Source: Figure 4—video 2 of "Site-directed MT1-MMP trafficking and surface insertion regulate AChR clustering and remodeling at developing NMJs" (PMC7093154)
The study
The authors use cultured Xenopus embryonic muscle cells to ask how microtubules, vesicle transport and matrix breakdown relate to acetylcholine receptor (AChR) clusters. Aneural clusters form without nerve on the cell's bottom surface; many are perforated (contain AChR-poor holes).

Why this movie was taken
It is the CLASP-knockdown half of a photobleaching (FRAP) pair; Figure 4—video 1 is the control. The live muscle cell expresses EB1-GFP, which labels growing microtubule plus ends, and carries a CLASP antisense morpholino (label CLASP-MO). CLASP is a microtubule plus-end-associated protein. Single greyscale panel, TIRF (signal near the bottom membrane), 100x objective. AChR labelling is not shown. The white box appears to mark the bleached region containing the perforated AChR cluster. The clock is in seconds, from -3.3 s (before bleaching) to 30.0 s; images were taken about every 3 s, so many file frames repeat. No scale bar; bleached areas were about 27 to 34 µm².

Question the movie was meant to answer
After bleaching, does EB1-GFP signal return in the boxed region of a CLASP-knockdown cell, and if so how fast and where?

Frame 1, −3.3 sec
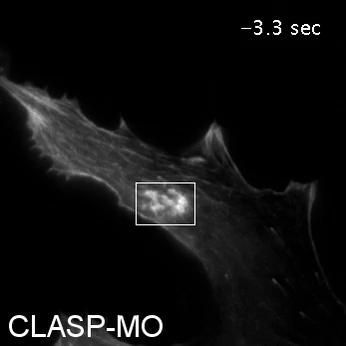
This embryonic muscle cell lies flat on its substrate, and the box marks the part of its bottom cortex that carries the perforated AChR cluster. Microtubules grow toward such sites by adding tubulin at their plus ends. EB1 binds the newly added lattice and, in other cells, swaps on and off within about a second, so each growing end carries a short comet. CLASP binds plus ends too; in cultured myotubes it helps tether them to the cortex at AChR clusters, which probably favours local vesicle delivery. Bleaching will destroy the GFP signal in the box without removing EB1, so any return must come from unbleached EB1-GFP diffusing in and binding there, or riding in on growing ends.

Before the bleach, EB1-GFP is already strongly concentrated at the cluster despite the morpholino, in merging lobes separated by dimmer gaps. The gaps may match the perforations, but without AChR labelling that is a guess. Only a few comet-like streaks stand out elsewhere, mostly in the broad part of the cell. CLASP loss, if effective, has therefore not abolished the accumulation. Crowded plus ends would explain it, but membrane lying closer to the glass could also brighten it in TIRF, and one frame cannot show turnover.

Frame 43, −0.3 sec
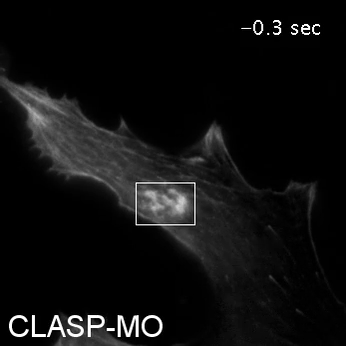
EB1-GFP keeps the same arrangement at the cluster up to the eve of bleaching, while growing microtubules advance elsewhere in the cell. In the broad part, several EB1 comets shift a short way toward the narrower, cluster-bearing side, with their brighter ends leading. If the box matches the stated bleach area, they cover roughly half a micrometre in 3 s, a plausible growth rate. Plus ends therefore still polymerise in this morpholino-treated cell; the movie cannot show how completely CLASP was depleted, and none of these comets reaches the cluster here.

At the cluster, the lobes and gaps persist, but the signal falls by about a tenth, most in the brightest parts, while the narrow part and a neighbouring cell hold theirs. General imaging fade would not be so selective. A slight softening of focus could contribute, as could bleaching of EB1 held close to the glass. Because EB1 normally exchanges within a second in other cells, the lasting pattern probably reflects stable places where it collects, not the same molecules staying put. Renewed plus ends or closer membrane remain possible; no separate comets resolve there.

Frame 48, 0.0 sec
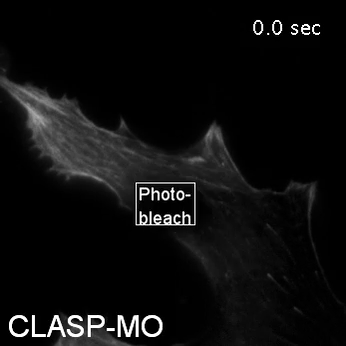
The bleaching pulse has destroyed the fluorescence of EB1-GFP around the cluster, while leaving EB1 and the microtubules presumably in place. The lobes are no longer visible between the caption's letters, but the lettering may hide residual signal, so this frame cannot set a reliable recovery baseline.

Dimming reaches well past the box, into the neighbouring cytoplasm, the cell margin beside the box and the nearer broad part, while the far broad part and the narrow end keep their signal. Scattered laser light could do this; so could soluble EB1-GFP diffusing through the beam and carrying bleached molecules outward. Either way, less fluorescent EB1 remains nearby to refill the cluster, so weak early recovery would not by itself mean lost binding sites.

One area does the opposite. Between the cluster and the pointed edge on the opposite margin, a band of cytoplasm turns up to about twice as bright in the same 0.3 s. More EB1-GFP has probably entered the TIRF layer there, by membrane settling closer to the glass or soluble protein moving in; the movie cannot say which.

Comets persist in the broad part, so the pulse has not visibly stripped EB1 from growing plus ends there.

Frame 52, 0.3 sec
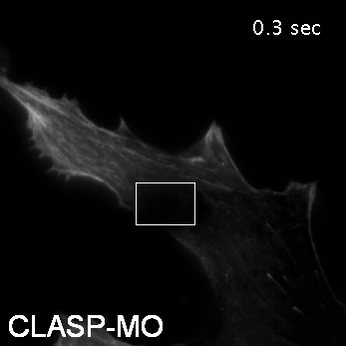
The cluster has lost almost all its fluorescent EB1-GFP, and with the caption gone this frame gives the first usable baseline: about 5% of the signal just before the pulse remains in the box. No lobes remain, so binding sites that persisted through the pulse have not refilled with fluorescent EB1.

The depleted halo around the box is essentially unchanged from 0.3 s ago. On the broad side and along the nearer margin any gain is within a few percent of the earlier level, and beside the cluster toward the narrow end and the opposite margin the signal falls slightly. A freely diffusing pool should even out small differences in this time, so the persistence suggests that the pulse depleted soluble EB1-GFP over a region too wide to refill at once. The band that brightened near the pointed edge is already fading a little.

Comets in the broad part have not visibly moved, as expected: at the earlier growth rate a plus end adds only about 0.05 µm in this interval. Nothing here yet tests CLASP.

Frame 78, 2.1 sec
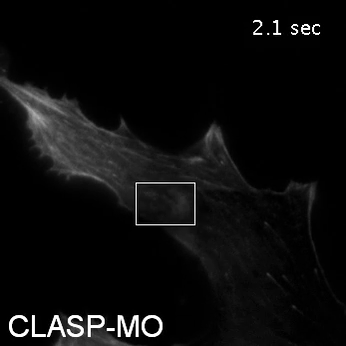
Fluorescent EB1-GFP is returning to the cluster within two seconds, too fast for microtubules growing in from outside. At the earlier growth rate a plus end would cover only about 0.3 µm in this time, and comets in the broad part make only about that advance. The signal, however, rises over several micrometres. Diffusion of unbleached EB1-GFP and its exchange onto sites already there fit this better. The cytoplasm just beyond the box toward the narrow end dims by about a tenth meanwhile, as expected if it trades fluorescent EB1 for bleached molecules.

The return is uneven. A haze appears first on the side facing the broad part and builds into the brightest lobe; a fainter patch follows toward the narrow end, with dimmer cytoplasm between. That side is probably resupplied sooner from the larger part of the cell. The lobe again outshines the gaps and the cytoplasm on the broad side. Retention on clustered plus ends could do this, but membrane closer to the glass would also magnify whatever soluble EB1-GFP is there.

The box has regained about 17% of what the pulse removed. EB1 exchange clearly persists in this morpholino-treated cell; whether it is slowed or reduced needs the later plateau and the control.

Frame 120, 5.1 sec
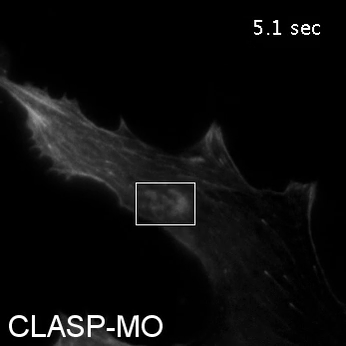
The cluster keeps gaining fluorescent EB1-GFP, and it returns as a pattern. The broad curved lobe facing the wide part of the cell brightens most, the patch toward the narrow end sharpens, and fainter bridges appear between them, leaving dimmer gaps, much as before the bleach. No sharp front crosses the box, but recovery is slightly ahead at its borders and on the broad side and slightly behind in its middle, as expected when fluorescent EB1 diffuses in from outside.

Relative to what the pulse removed, lobes, gaps and the bleached cytoplasm on the broad side have all recovered by roughly a third. The lobes gain most simply because they held most. Resupply of the shared soluble pool therefore probably sets the pace, with any binding in the lobes fast enough to follow it; EB1 exchanges on single plus ends with a half-time of about 0.2 s in HeLa cells (PMC4791250). This shared timing cannot tell binding from membrane lying closer to the glass.

Comets in the broad part advance only a fraction of a micrometre. Similar growth inside the cluster could renew sites locally, but no individual ends resolve there. No plateau is visible yet.

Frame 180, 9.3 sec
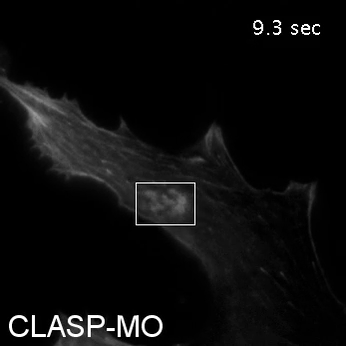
The cluster keeps loading fluorescent EB1-GFP. The curved lobe facing the broad part, the patch toward the narrow end and the bridge between them all brighten in place, and the layout now closely matches the one before the pulse. About half of what was lost is back, in lobes, gaps and the neighbouring bleached cytoplasm alike, so the cluster is still following its soluble supply. Meanwhile the unbleached narrow part dims by about 7% while a neighbouring cell, a gauge of imaging fade, barely changes. The narrow part is probably paying for the recovery, sending fluorescent EB1 toward the cluster and receiving bleached molecules in return.

Microtubules keep growing outside the box. Comets in the broad part advance roughly half a micrometre toward the cluster side, and two on the narrow side move toward the narrow end, away from the cluster. A fainter end has become visible just beyond the corner of the box and grows the same way. None of these plus ends enters the cluster, so they cannot account for its recovery.

The signal is still rising, so exchange persists despite the CLASP morpholino, but a plateau, and any deficit, cannot yet be judged.

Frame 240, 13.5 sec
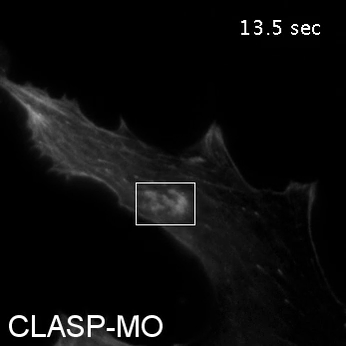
The cluster is still gaining fluorescent EB1-GFP, but more slowly than in the first seconds. The curved lobe facing the broad part brightens a little more and the patch toward the narrow end becomes slightly clearer, with both in the same places and the gaps still dim. Slowing uptake is what an exchanging pool does as its bleached molecules are replaced. How far it has slowed is uncertain, since the gain is small and focus or imaging fade could mask some of it. If a plateau comes below the pre-bleach level, it need not mean immobile EB1, because the pulse also depleted the shared cytoplasmic pool.

Microtubules continue to polymerise around the cluster. Comets in the broad part creep toward the cluster side, and those on the narrow side move away from it. New small EB1 spots appear in both regions, including one just outside the box; they may be ends starting to grow or entering the TIRF layer. None can be followed into the cluster, so soluble exchange remains the better explanation.

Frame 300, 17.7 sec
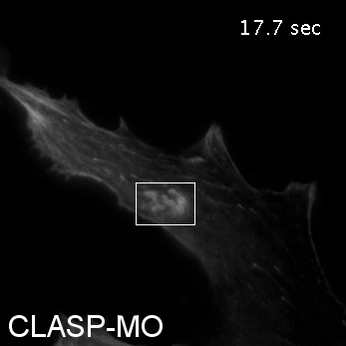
EB1-GFP at the cluster is levelling off: fluorescent EB1 there is coming into balance with the partly bleached pool that supplies it. The curved lobe gains only about 4% and the patch toward the narrow end about 7%, roughly half of the gain in the previous interval. The lobes and gaps keep their places, so the layout looks stable over seconds even as EB1 exchanges. Slow recovery is probably still going on, since the rise continues against imaging fade. Binding and release may have balanced all along; what changes is the share of fluorescent molecules.

The small spot just outside the box has become a streak pointing toward the narrow end, and its neighbour has advanced the same way by roughly 0.4 µm, so both are growing plus ends. Their tails point back toward the cluster, so these microtubules probably pass beside or beneath it, but the frames do not show the ends leaving it. Comets in the broad part also move in this direction. The visible microtubules therefore seem to share one polarity along the cell rather than converging on the cluster. Weak cortical capture after CLASP loss could fit, but so could ordinary muscle-cell alignment; control cells are needed to separate them.

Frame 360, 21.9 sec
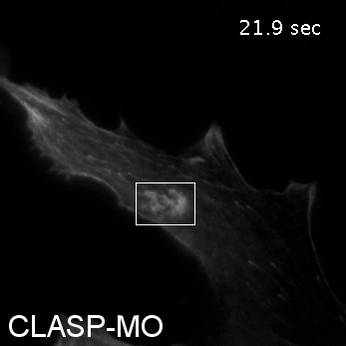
EB1-GFP at the cluster is close to a steady level, gaining only 2 to 4% in four seconds; most of the visible recovery came within the first ten. Even with the CLASP morpholino, then, much of this EB1 pool is exchangeable. The missing remainder is shared: lobes, gaps and the bleached cytoplasm just outside have each regained roughly three fifths of what the pulse removed. That is what a diluted common pool would give, so the deficit need not mean that part of the EB1 in the lobes is immobile.

The layout inside the cluster does not visibly change, in its lobes or in its finer detail. Plus ends advancing at the rate seen outside would have moved about 0.4 µm in this time, so steadily advancing ends do not explain the whole pattern well; fixed sites, ends pausing or growing in place, or close membrane remain possible, and no single ends resolve inside.

Microtubules beside the cluster keep polymerising. The two comets just outside the box advance roughly 0.4 µm farther toward the narrow end, and comets in the broad part move the same way. None visibly enters the cluster or stops at its edge, so these frames show no capture there.

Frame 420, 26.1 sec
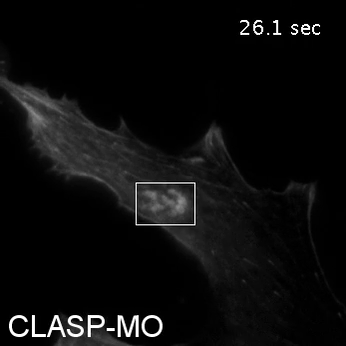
EB1-GFP at the cluster still creeps upward: the lobe facing the broad part and the patch toward the narrow end each gain about 3 to 4%, while a neighbouring cell loses about as much to imaging fade. Exchange with the wider cell is therefore probably still adding fluorescent EB1, a little faster than the raw signal shows. The narrow part keeps dimming slowly, but by an amount that fade can now explain, so its exchange with the bleached zone is largely over. Inside the cluster the lobes, bridge and gaps again hold their shape, so a stable set of places keeps concentrating EB1 while the molecules there turn over.

Outside, microtubule ends do change from one moment to the next. Of the two comets beside the box, one is no longer distinct, having perhaps stopped growing or left the TIRF layer, while the other has moved a few tenths of a micrometre farther from the cluster. The longer comet farther along the narrow side has also dimmed. Comets in the broad part advance slightly in the same direction, and a new spot stands out there, but none visibly enters the cluster.

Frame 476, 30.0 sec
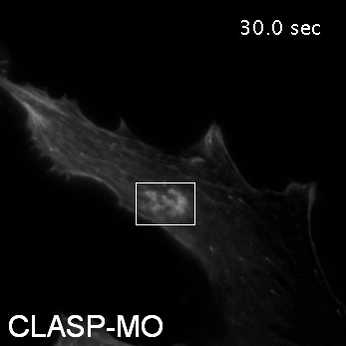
EB1-GFP at the cluster stays near its final level to the end of the movie, with both lobes perhaps 1% brighter than four seconds ago. The layout is unchanged and still closely matches the one before the pulse. The box has regained a little over 60% of what the pulse removed, or about 70% if the fade seen in the neighbouring cell is allowed for.

Microtubules keep growing outside. A pair of comets in the broad part becomes more distinct and advances roughly 0.4 µm toward the narrow end. The spot that recently appeared nearer the cell margin brightens and moves the same way, supporting a growing plus end. None enters the cluster.

Exchange at the cluster therefore persists under the CLASP morpholino, with a half-time of about 4 to 5 s and about three quarters of the visible recovery within ten seconds, spread across lobes and gaps. Because the neighbouring bleached cytoplasm recovers on a similar schedule, this time probably reflects resupply of soluble EB1 more than its hold on binding sites. Whether CLASP loss slows or reduces exchange requires curves from many cells beside controls.

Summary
EB1 binds growing microtubule plus ends and exchanges with a soluble pool, so bleaching tests how quickly a local accumulation is replaced. Before the pulse (−3.3 s), this CLASP-morpholino cell concentrates EB1-GFP in lobes at the boxed cluster. By 0.3 s those lobes are gone and the nearby cytoplasm is dimmer. Fluorescent EB1 returns by 2.1 s, before ends growing at the visible rate could cross the cluster. It brightens in place through 9.3 s, slows by 13.5 s, and creeps up only a few percent from 17.7 to 30.0 s. Lobes, gaps and the bleached cytoplasm on the broad side recover by similar fractions, while the unbleached narrow part dims more than a neighbouring cell. Diffusion from the rest of the cell therefore probably sets the pace, with any binding fast enough to follow. Outside, comets keep growing at about 0.1 to 0.15 µm/s, mostly toward the narrow end, and none visibly enters the box.

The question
EB1-GFP does return in the CLASP-knockdown cell, and the movie shows this clearly (0.3 s against 2.1 and 9.3 s). The box regains about 62% of what it lost, half of that in about 4 s; allowing for imaging fade gives about 72% and 4.5 to 5 s. Recovery is slightly earlier on the side facing the broad part and re-forms the original lobes (9.3, 17.7 and 30.0 s against −3.3 s).

The control movie recovers about 39%, with a half-time near 3 s. Its smaller fraction does not mean weaker exchange, because the pulse depleted a large part of that cell too, and no unbleached neighbour is available there to correct fade. One cell of each kind, in different shape and focus, cannot show whether CLASP loss altered recovery. That needs corrected curves from many cells and a check of knockdown.

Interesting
1. The lobes re-form almost exactly where they were and hardly change for the rest of the movie. In the control, the cluster's fine pattern changes more within four seconds and at least one comet moves through it. Plus ends in the knockdown cluster may be fewer or paused, or EB1 may sit on fixed sites; closer membrane or softer focus could also hide moving ends. I am confident of the stable pattern, not the cause. Imaging AChR, tubulin and a soluble fluorophore together, with low-dose nocodazole, would separate these.

2. Nearly all comets that could be followed grow toward the narrow end, and none stops at the cluster; two become visible right beside it and grow away. In the control, comets grow both ways along the cell. This could mean differently aligned microtubules in two differently shaped cells, or weak capture after CLASP loss. I am sure of the directions, but it is one cell each. Tracking many control and knockdown cells, with CLASP rescue, would test it.

3. An elongated bright patch between the cluster and the nearby pointed cell edge stays in place for 30 s, unlike a comet. It may be an adhesion-like contact, where close membrane raises the signal. At the pulse, cytoplasm around it brightens at once, then fades over about ten seconds, perhaps as membrane moved toward the glass and away again. I am sure of both events, but their cause is a guess. Paxillin or vinculin labelling beside a membrane marker would test it.

